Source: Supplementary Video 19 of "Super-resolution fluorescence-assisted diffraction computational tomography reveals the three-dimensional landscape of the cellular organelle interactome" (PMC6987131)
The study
The authors combine optical diffraction tomography (ODT), which maps refractive index in 3D without labels, with fluorescence structured illumination microscopy, and use it to follow organelles in live cells. Among them are vacuole-like vesicles that look darker than the cytosol, which they name dark-vacuole bodies (DBs).

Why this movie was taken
It belongs to long-term imaging of what DBs do during their lifetime. A live COS-7 cell is filmed by ODT only, with no fluorescent label. Grey level is the refractive index difference (Δn, bar from -0.013 to 0.027): brighter means higher index. In this paper's ODT images, worm-like tubules are mitochondria, the brightest vesicles are lipid droplets, and larger, less bright vesicles are late endosomes/lysosomes. Single panel; the view changes from wider (scale bar 2 µm) to enlarged (1 µm). A magenta circle and red line appear in the enlarged view; they probably mark a tracked vesicle and its path, but no legend explains them. One volume about every 5 s; printed clock (min:s) from 00:00 to 33:10.

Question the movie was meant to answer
What happens to a DB over about half an hour, in position, size and refractive index?

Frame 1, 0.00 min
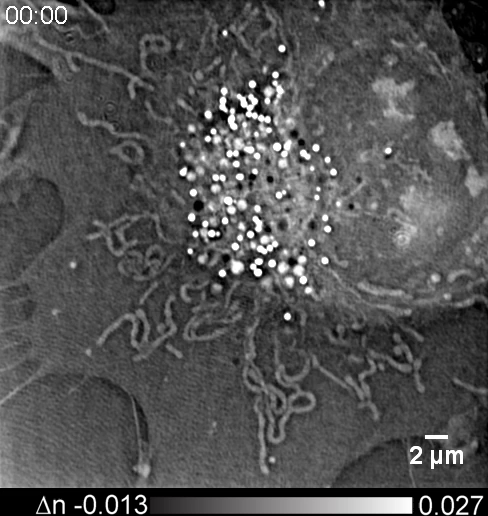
This COS-7 cell keeps its organelles concentrated beside the nucleus, where, in mammalian cells generally, microtubules converge and dynein gathers endosomes and lysosomes. Without labels, refractive index reports how densely each compartment is packed. Lipid droplets are the brightest beads, crowded into a perinuclear cluster with larger, fainter late endosomes/lysosomes between them. Mitochondria extend outward as long, looped tubules, and the large nucleus holds irregular dense bodies, probably nucleoli.

Among the crowded vesicles, and a few at or over the nuclear edge, lie round bodies darker than the cytosol: the dark-vacuole bodies (DBs). Their low index means their lumen holds less dry mass than the surrounding protein-rich cytosol, so they are probably membrane-bound compartments filled with dilute fluid, as in swollen endosomes or macropinosomes. This frame cannot establish their origin, and dark spots touching very bright droplets could partly be reconstruction undershoot.

The cell looks to be in interphase and unstressed: it is spread, its nucleus is intact and its mitochondria are tubular rather than fragmented. The DBs already differ in size and darkness, perhaps reflecting different ages or focal depths. Following one for half an hour will test whether it travels, grows by fusion or fluid uptake, shrinks, or loses its contrast with the cytosol.

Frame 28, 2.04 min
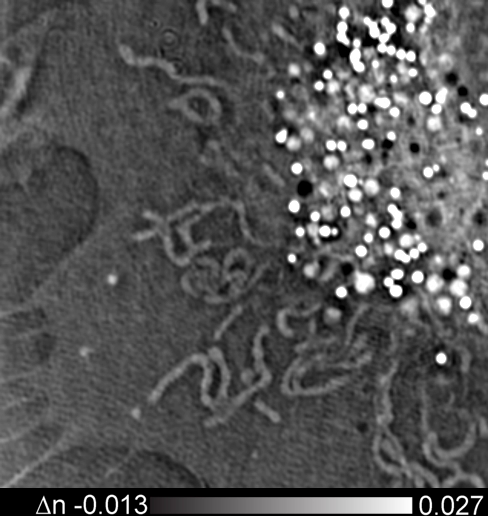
The DBs in this cell share a moving neighbourhood. Through 01:35 on the clock, lipid droplets shuffle within the perinuclear cluster and mitochondria bend and recoil but stay tubular, probably driven by microtubule motors and cytoplasmic agitation. The large DB on the cluster's outer border stays dark throughout, and stays nearly in place only until about 01:15; by 01:35 it has slipped roughly 1.5 µm outward, clear of the droplets, the start of a directed move that motors could explain. At the nuclear side, a larger, darker DB becomes distinct beside the droplets between 00:45 and 01:10 and is still there at 01:30. It may have arrived, swollen or fused, but it could equally have moved into the focal plane.

The current view does not show a later state. Its droplet pattern and mitochondrial loops match 00:00, and the clock is gone, so the movie has returned to its first volume and is zooming in. The apparent reversal of the cell's rearrangements, and the enlarged DBs, are therefore not biological. The zoom moves toward the border DB, probably the one to be followed.

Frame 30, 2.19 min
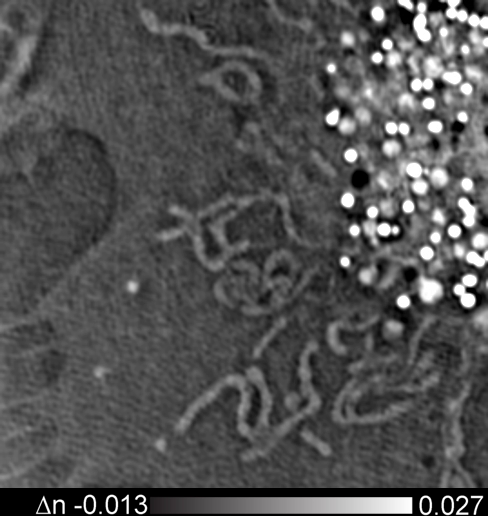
The cell shows no new behaviour here. Its droplets, DBs and mitochondrial loops keep the same relative arrangement, so this is one volume being enlarged, and the apparent growth of the DBs is not swelling.

The enlargement drops the nucleus and most of the droplet cluster but keeps the border DB in view, at the inner side, with the mitochondria and the organelle-poor cytoplasm outward of it. That framing fits a DB expected to leave the cluster rather than stay in it, and the border DB had already begun to slip outward by 01:35. The cytoplasm ahead of it holds looped mitochondria, then few organelles and scattered small vesicles. Straight bands, possibly actin bundles or membrane folds, lie beside broad, curved low-index areas, so the outermost part is probably thin peripheral cytoplasm.

Other cells carry late endosomes and lysosomes in both directions along microtubules, so such a vesicle has a plausible route outward, but no movement can be judged from a single volume.

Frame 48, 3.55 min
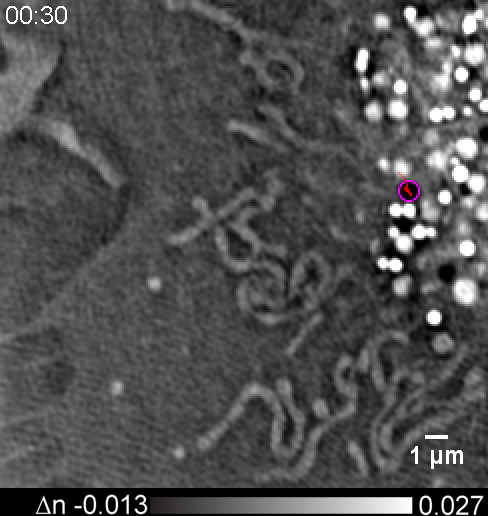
The tracked compartment is the DB on the edge of the lipid-droplet cluster. From 00:00 to 00:30 on the clock this DB stays round, dark and a little under 1 µm wide, so its dilute lumen is neither filling with dense material nor visibly swelling. It nets only about 0.6 µm, with small reversals, while droplets beside it separate and regroup. This looks more like confinement and jostling among crowded organelles than a sustained motor-driven run, although brief tugs by motors could contribute.

The rest of the cell is more active. Mitochondria near the cluster bend and shift but stay tubular. Along the curved low-index area on the organelle-poor side, a dense ridge appears by 00:15 and thickens and lengthens by 00:30, probably an actin-driven membrane ruffle or fold. In other cells ruffles can close into macropinosomes, but none forms here.

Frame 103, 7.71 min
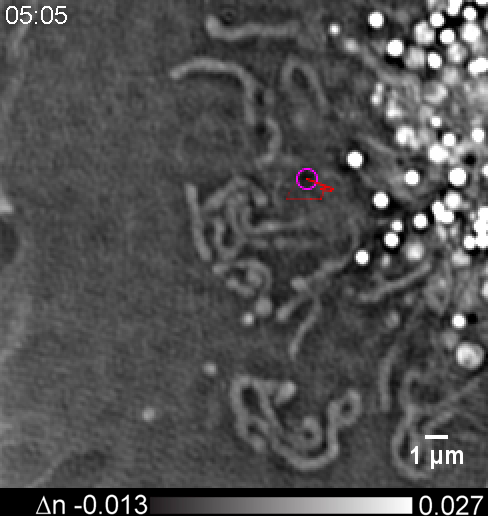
The DB breaks out of its confinement and behaves as motor-driven cargo. It stays at the cluster edge until about 01:15, then by 02:00 has run nearly 6 µm along a smooth, gently curved path into the mitochondria-rich cytoplasm, peaking near 0.3 µm/s. An outward, directed run like this fits transport along a microtubule, probably by kinesin. It then stalls and shuttles 1–3 µm back and forth, as expected if opposing motors compete or the vesicle switches tracks; vesicles carrying purified kinesin and dynein alone show the same runs, pauses and reversals (PMC10662051). So the earlier jostling was only a phase.

The DB is about 0.9 µm across during and after the run and far below the cytosol in index, at least 0.011 lower. Its contrast vanishes for about 15 s at 03:25–03:40 and is back by 03:45; a second dip runs from 04:45 to 05:05 and is already lifting. Such quick returns of darkness fit movement in depth rather than the lumen filling with dense material.

Mitochondria fold and straighten but remain tubular. The dense ridge on the organelle-poor side is gone from its original place by 02:00, and thinner folds come and go nearby, supporting a transient membrane ruffle.

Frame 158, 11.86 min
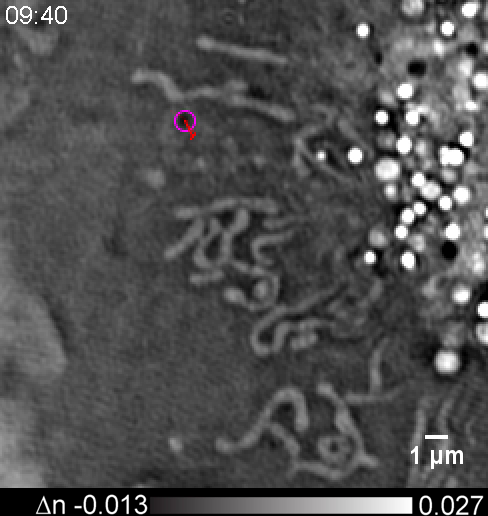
The DB makes a second outward run and then starts to lose its darkness. Between 05:05 and 07:25 it travels a further 7 µm or so away from the droplet cluster in a fairly consistent direction. Its net speed, about 0.05 µm/s, is well below that of a continuously stepping kinesin, so outward motor runs were probably broken by pauses. From 07:25 it wanders only about 1 µm, with small reversals, beside the outer end of a mitochondrion. The two may share a microtubule or be tethered, but proximity alone cannot show that.

The DB is fully dark again from about 05:50 to 06:50. Then, as it arrives, its contrast with the cytosol falls by about half within 40 s and stays there to 09:40, while its width narrows from about 0.8 to 0.65–0.7 µm. The neighbouring mitochondrion stays as bright throughout, so this is no general shift of focus; a lumen losing water and becoming more concentrated fits best. Macrophage macropinosomes do this by exporting Na+ and Cl−, with water following (PMC9203271). The DB moving alone in depth is not excluded. The large DBs among the droplets remain very dark.

That mitochondrion loops, then straightens; another keeps a ring-shaped bend. On the organelle-poor side, broad dense lobes replace the thin folds, probably larger ruffles or thicker cytoplasm.

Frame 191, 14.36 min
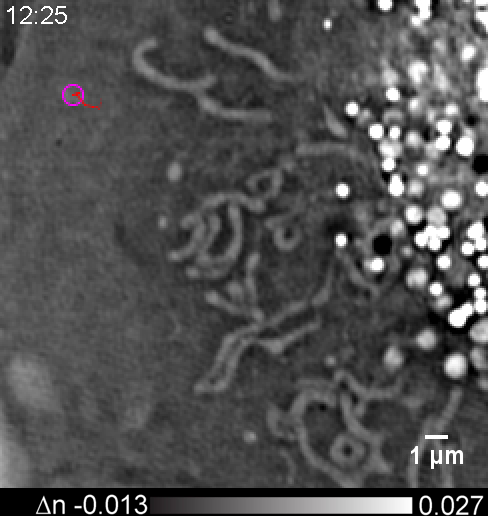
The DB was only paused, because it now makes a third outward run into nearly organelle-free cytoplasm, and during that run it stops being a dark vacuole. It shifts little until 10:05, covers about 4 µm by 11:05, stalls until 11:55, then moves roughly another 1 µm by 12:25. This run-and-pause pattern again suggests intermittent microtubule transport, probably with kinesin dominating. The DB follows the neighbouring mitochondrion to its outer tip and passes it at about 11:00, so any tether was brief.

The DB pales further from 10:00, crosses the index of the cytosol at about 11:00 as it leaves the tip, and from 11:10 the marker holds a faint body slightly denser than the cytosol, by about 0.002. Because this continues the stepwise paling that began near 07:00, the lumen has probably gone on concentrating or received dense content. A small pale spot lay beside the DB at 10:35–10:55, however, so the marker may instead have passed from the DB to a different vesicle. By contrast, a large DB among the droplets stays very dark while moving to the cluster's outer edge, so DBs in this cell do not change in step.

The mitochondrion the DB left curls its outer end into a hook by 12:25, without fragmenting.

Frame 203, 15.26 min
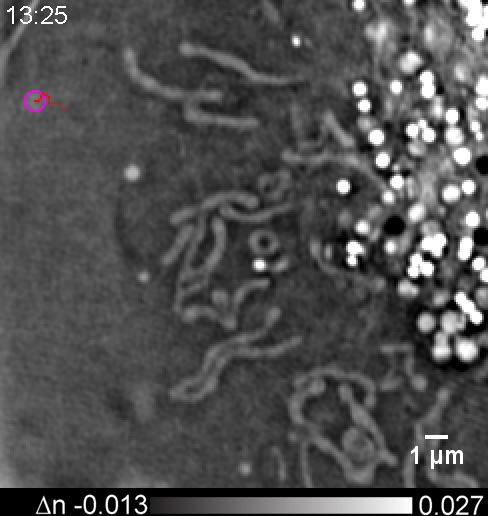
The DB keeps creeping outward, but as a slow zigzag: it nets about 1.7 µm in a minute, with sidesteps until 12:45 and another turn by 13:25. Part of this movement may not be its own. A dense vesicle nearby moves almost as far outward over the same time, and several mitochondria shift about 1 µm the same way, while some droplets at the cluster edge hardly move. This suggests that local cytoplasmic flow or shifting microtubules add to any motor stepping, so kinesin alone is a less secure explanation for this stretch than for the fast early run.

The tracked body now stands out as a faint vesicle denser than the cytosol, and its excess index grows over the minute, to about 0.004. If it is still the original DB, its lumen continues to gain dry mass per volume. The large DB at the cluster edge stays very dark while moving slightly back inward.

The hooked mitochondrion opens into a gentle curve. A lipid droplet appears beside a ring-shaped mitochondrion by 13:15, having travelled from the cluster or come into focus. The broad dense lobes on the organelle-poor side vanish by 12:55, supporting transient ruffles.

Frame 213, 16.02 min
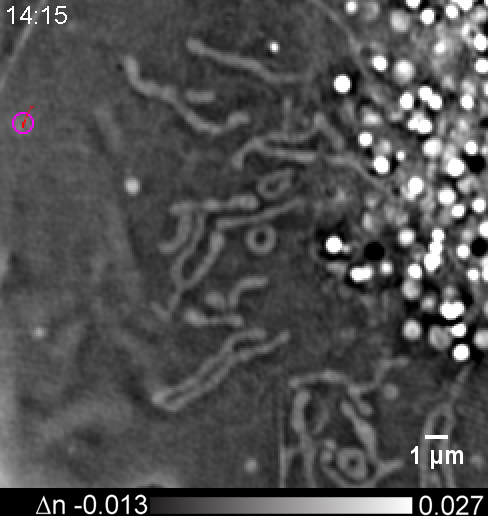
The tracked DB changes course: instead of heading outward, it drifts mostly sideways through the organelle-poor cytoplasm, netting about 1.1 µm in 50 s, with almost all of it before 14:05. A dense vesicle between it and the mitochondria shifts about 0.6 µm the same way, so shared cytoplasmic flow may contribute. Yet another dense vesicle runs about 5 µm outward, turning after 14:00. That mismatch argues against uniform flow alone and suggests motor transport remains active here.

The tracked body remains slightly denser than the cytosol, so the change from a dilute to a dense compartment has not reversed. The large DB in the cluster stays very dark. It deforms briefly at 13:35, then hops about 1.4 µm outward between 14:05 and 14:15 while a nearby droplet barely moves, probably pulled by motors.

Two neighbouring mitochondria come to look like one continuous tubule, with a short separate piece beside it; fusion and fission could explain this, but so could crossing or tilting. Dense folds reappear on the organelle-poor side by 14:00, consistent with renewed ruffling.

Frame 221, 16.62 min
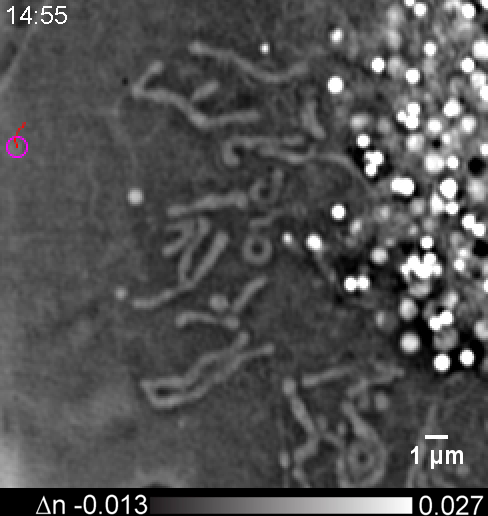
The large DB at the edge of the droplet cluster, until now the most persistent, loses its identity. It is round and very dark until 14:30, ragged at 14:35–14:40, and gone from its place by 14:50. It may have collapsed, fused with another compartment or moved in depth. Depth is hard to exclude, because the neighbouring droplet, which separates from a smaller one, looks smaller and loses its dark surround over the same seconds. Other DBs deeper in the cluster stay dark, so DBs did not fade together.

The tracked DB barely moves until 14:35, then drifts about 0.8 µm sideways by 14:55, still a faint body denser than the cytosol. Meanwhile a dense vesicle runs inward about 2.8 µm between 14:20 and 14:35, probably dynein-driven, then slows beside a mitochondrial tip. Traffic here therefore runs both ways, weakening bulk flow as a full explanation.

One mitochondrion kinks sharply, while a paired one opens into a hairpin loop. The dense folds on the organelle-poor side fade again, as transient ruffles would.

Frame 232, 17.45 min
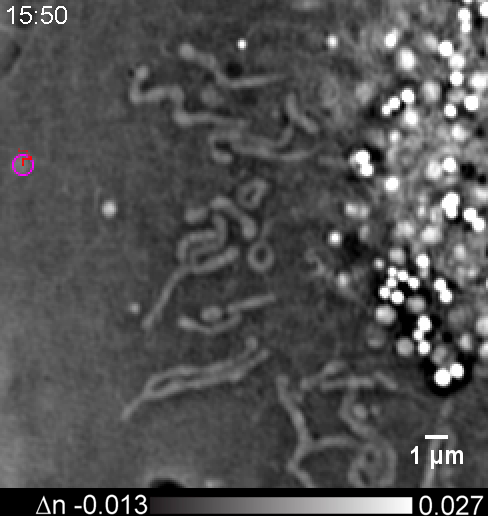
The tracked DB now mostly wanders in place. Between 14:55 and 15:50 it moves sideways, backtracks, shifts briefly toward the droplets and turns out again, netting only about 0.9 µm of a 2.7 µm path. These reversals fit cytoplasmic jostling or weak, opposing motor pulls better than a sustained run. It stays slightly denser than the cytosol, like the faint endocytic vesicles of this cell rather than a DB. The nearest dense vesicle moves about 1.2 µm outward, mostly by 15:05, so the two are not carried together.

A dark round body appears beside an outer mitochondrion by 15:30 and persists to 15:50. It may be a DB that arrived or formed there, though movement into focus is equally possible.

The hairpin mitochondrion narrows by 15:25, then extends a single thin tail outward by 15:40, probably pulled along a microtubule. Neighbouring tubules buckle into tight curves; whether any fused is unclear. In the cluster, a compact group of lipid droplets loosens into a chain of separate beads, probably by motor-driven rearrangement and shifts in depth.

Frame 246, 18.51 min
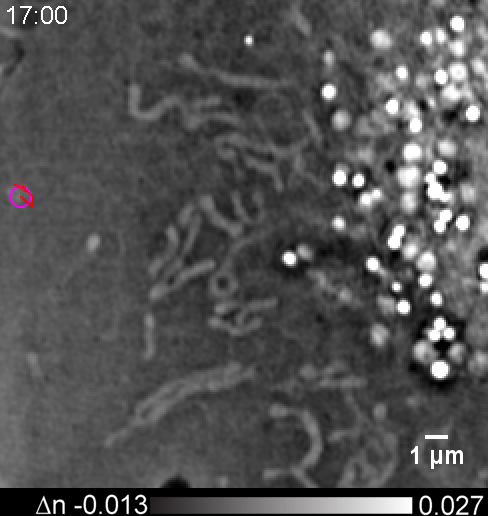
The tracked DB now seems to be carried mainly by local cytoplasm. It drifts sideways about 1.4 µm, steadily until 16:50, with small in-and-out wobbles, and the nearest dense vesicle shifts sideways by nearly the same distance over the interval. That revives shared flow or shifting microtubules as an explanation, although the vesicle also moves outward on its own. The tracked DB stays denser than the cytosol, by about 0.004, with no return of a dark lumen.

In the cluster, a tight knot of small lipid droplets breaks up between 16:00 and 16:15, so it was a loose aggregate. A droplet beyond the cluster edge by 16:35 moves about 1 µm further outward by 17:00. Behind it, a diffuse dark area sharpens into a large, round DB at 16:50 and blurs again ten seconds later. Such rapid change best fits movement through focus, making depth a more likely reason for the earlier loss of the large DB.

The coiled mitochondria unfold into straighter tubules. One ring opens into a U, and the thin tail looks detached by 17:00, suggesting fission or a dip out of focus.

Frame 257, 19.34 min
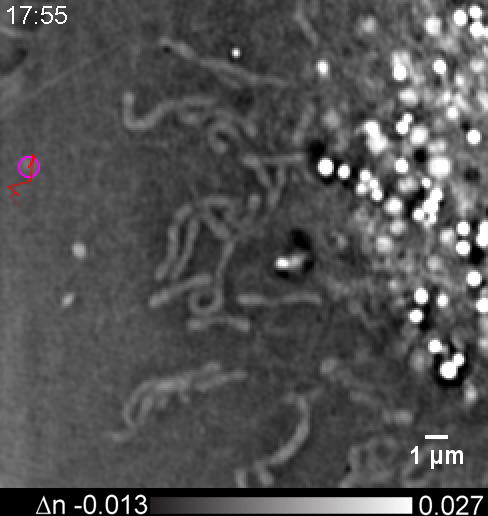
The tracked DB stops drifting and makes a brief, directed hop. It jitters over about half a micrometre until 17:35, then moves about 1.8 µm inward and sideways by 17:45, before slipping back about 0.6 µm. The nearest dense vesicle instead ends about 0.7 µm farther outward, so shared flow cannot explain this step. A short motor pull probably can; the tracked body stays visible as a faint vesicle, denser than the cytosol, before and after the hop, so a tracking error is less likely.

At the cluster border, the large DB behind the detached droplet is distinct at 17:20–17:25, blurs at 17:35 and is sharply round again at 17:45, supporting movement through focus. By 17:55 its dark area is irregular, with dense material beside it: deformation, contact with another vesicle or overlap in depth. Another DB sharpens beside a droplet chain from 17:35.

Coiled mitochondria straighten into rods by 17:20, while a ring now looks continuous with a neighbouring tubule, forming a lasso. Fusion is possible, but so is reorientation.

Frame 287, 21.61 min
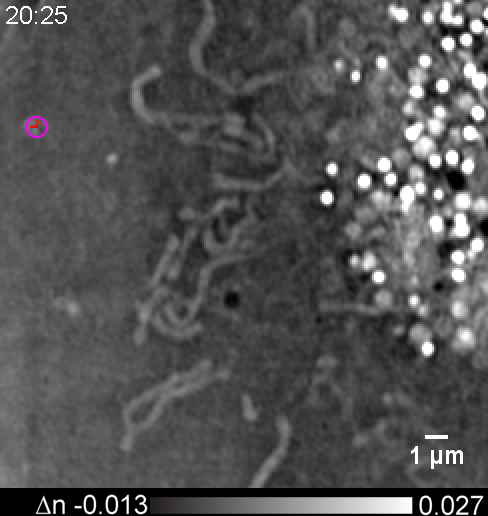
The dark, well-resolved DB beyond the droplet cluster now behaves as directed cargo. It probably emerges from the irregular dark area seen at 17:55: by 18:45 a compact round DB, about 0.7 µm wide, lies nearby without the bright droplet. It then travels roughly 4 µm outward, fastest before 19:35, and by 20:00–20:25 stalls near a coiled mitochondrion. A rod-shaped mitochondrion moves about 3 µm the opposite way, toward the cluster, so bulk flow cannot explain both; opposing microtubule motors probably can. The DB stays far below the cytosol in index during the run, so its lumen remains dilute, and it pales only slightly once stalled.

The tracked DB drifts sideways about 2 µm until 18:45, then mostly jitters within a micrometre, suggesting that it is confined or held weakly. It is denser than the cytosol throughout, most clearly so around 19:00–19:30, the opposite state to the dark DB at the same time.

Larger, fainter vesicles, probably late endosomes/lysosomes, line the cluster edge around 18:45–19:35 and are mostly lost by 20:25, through dispersal or depth. The lasso mitochondrion opens into a hook, and two parallel tubules come to look like a closed loop, although overlap could mimic fusion.

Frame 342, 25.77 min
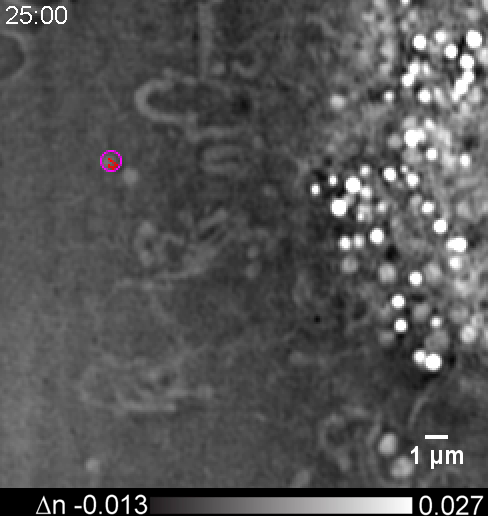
The tracked DB reverses its long-term course and returns inward. It covers about 1.7 µm by 21:10, creeps further toward the mitochondria until 23:30, then mostly jitters, netting roughly 3.7 µm. The nearest dense vesicle moves inward only about 0.8 µm, so shared flow explains little; intermittent dynein pulls with pauses probably contribute. The two end about 1 µm apart without visible fusion. The tracked DB stays denser than the cytosol throughout.

The well-resolved DB stays within about a micrometre until 21:55 and pales: its contrast falls by roughly half between 20:00 and 21:30, partly recovers at 21:55, and after the DB drifts up against a mitochondrial tubule it is lost by about 22:50. A rising lumen index, as in the tracked DB, could explain the gradual part; the brief recovery suggests that depth contributes, and collapse or fusion at the end cannot be excluded.

Droplets at the cluster border gather by 21:55, ring a small dark centre at 22:45, and spread out by 25:00: reversible clustering rather than coalescence. The lower mitochondria coil, then stretch; mitochondrial contrast is weak by 25:00, so depth probably matters. A curved dense rim encloses a darker area on the organelle-poor side from 23:30, perhaps a ruffle or large vacuole.

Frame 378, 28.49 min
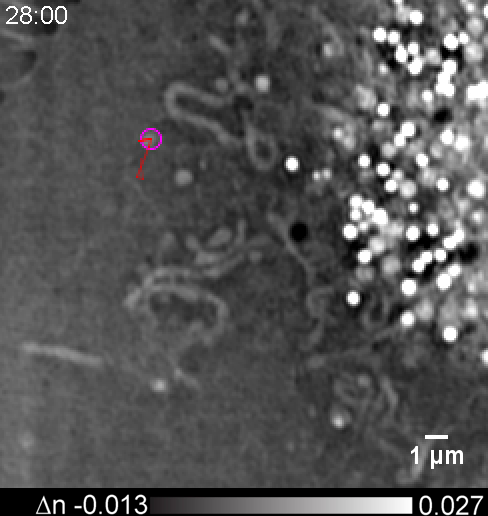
A well-resolved DB separates from its lipid-droplet neighbours at the cluster border. Droplets gather tightly around an irregular dark area at 25:30–26:00; by 26:30 a round, very dark DB stands at their edge. It moves about 1 µm outward by 27:00, slows by 27:30 and then drifts sideways. By 28:00 it lies clear of any droplet, about 0.8 µm wide and still sharply dark, so its low index is real rather than droplet undershoot. Transient contact or crowding, followed by a motor pull, could explain this. Its identity with the DB lost by 22:50 cannot be established.

The tracked DB moves about 2 µm inward by 26:00, backs out roughly 1 µm by 26:30, holds until 27:30, then hops almost 2 µm sideways by 28:00. Such reversals suggest intermittent, competing motors. It remains a faint vesicle denser than the cytosol, about 0.005 above it.

Mitochondria regain contrast, supporting depth as the cause of their earlier faintness. The lower coil fades, and a straight rod appears nearby by 27:30, either uncoiled or newly arrived; the upper hairpin persists, with a small ring at its inner end.

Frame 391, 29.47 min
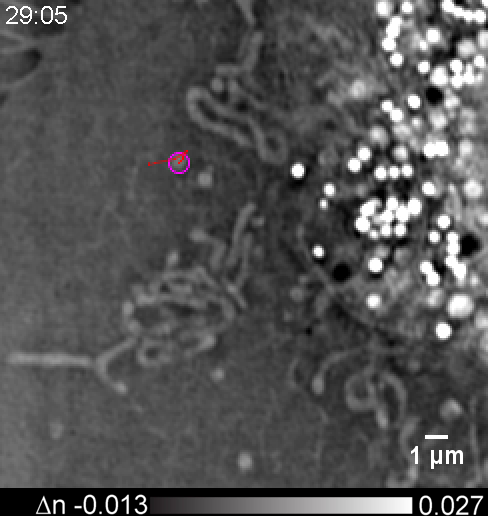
The well-resolved DB reverses and returns to the droplet cluster, so its release was temporary. It first edges about 0.5 µm outward by 28:20, then moves roughly 2.5 µm inward and sideways by 28:55 before slowing. A droplet beside it from 28:10 is passed and left behind, which argues against stable attachment; the DB was probably pulled by dynein, or switched tracks. It stays dark and similar in size, so its lumen remains dilute.

The tracked DB steps sideways about 1 µm by 28:10, holds until 28:35, hops about 1.2 µm inward by 28:45, then jitters. The nearest dense vesicle and the mitochondrial hairpin shift inward less over that hop, so shared flow could explain only part of it. The tracked DB stays denser than the cytosol, though far fainter than the lipid droplets, while the DB at the cluster keeps its dilute lumen.

The straight mitochondrial rod gains a forked inner end by 28:35, and one arm appears continuous with the coil from 28:45. The junction persists, fitting tip-to-side fusion or branching, although overlap remains possible. The coil meanwhile folds into tighter loops.

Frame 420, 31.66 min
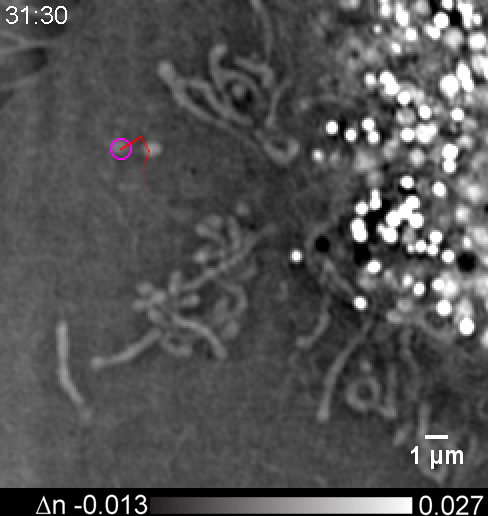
The tracked DB turns outward again, now in close company with the nearest dense vesicle. It sidesteps about 1 µm by 29:30, creeps outward, backtracks by 30:40, then moves roughly 2.6 µm sideways and outward by 31:30. Both organelles net about 2.6 µm. From 29:55 to 31:15 they stay within 0.7–1 µm of each other, centre to centre, changing places several times, and then part. Contact or a shared microtubule fits this prolonged pairing better than flow alone, but no fusion is visible: the marked body is still a faint vesicle denser than the cytosol, its companion a brighter one.

At the droplet cluster, two very dark DBs lie side by side from 30:00, about 1.1 µm apart, and are farther apart by 31:30. Close contact therefore does not commit DBs to fuse.

The outer mitochondrial rod shows a gap from its neighbour at 30:00–30:30, touches it tip to tip at 30:40, then bends into a hook and is apart again from 30:50, with two distinct tips that move away from each other by 31:30. Fission followed by a brief contact probably occurred, though movement in depth remains possible.

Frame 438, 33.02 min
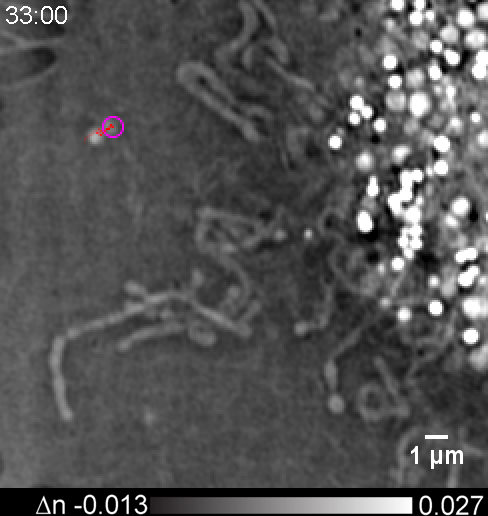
The tracked DB makes a short outward run, then reverses. It moves about 1.7 µm outward by 31:45, holds until 32:00, then creeps roughly 1.8 µm inward and sideways by 33:00. The dense vesicle stays behind during that run, leaving them more than 3 µm apart, then dashes more than 1 µm to reach the DB at 32:15 and swings round to its other side by 32:25, so independent motor pulls explain these moves better than shared flow. From then on they remain 0.7–1 µm apart and drift together without visible fusion. The tracked DB is denser than the cytosol, as it has been for over twenty minutes; so lasting a state argues against a passing dip out of focus, although an early switch of the marker to another vesicle is not excluded.

At the cluster, two dark DBs touch at 32:00 and are separate again by 32:30. They and a third pale or vanish by 33:00; such joint loss favours a shared depth shift.

The separate mitochondrial rod nears a neighbouring tip by 32:30 and looks continuous with it from 32:55, consistent with end-to-end fusion, although overlap remains possible.

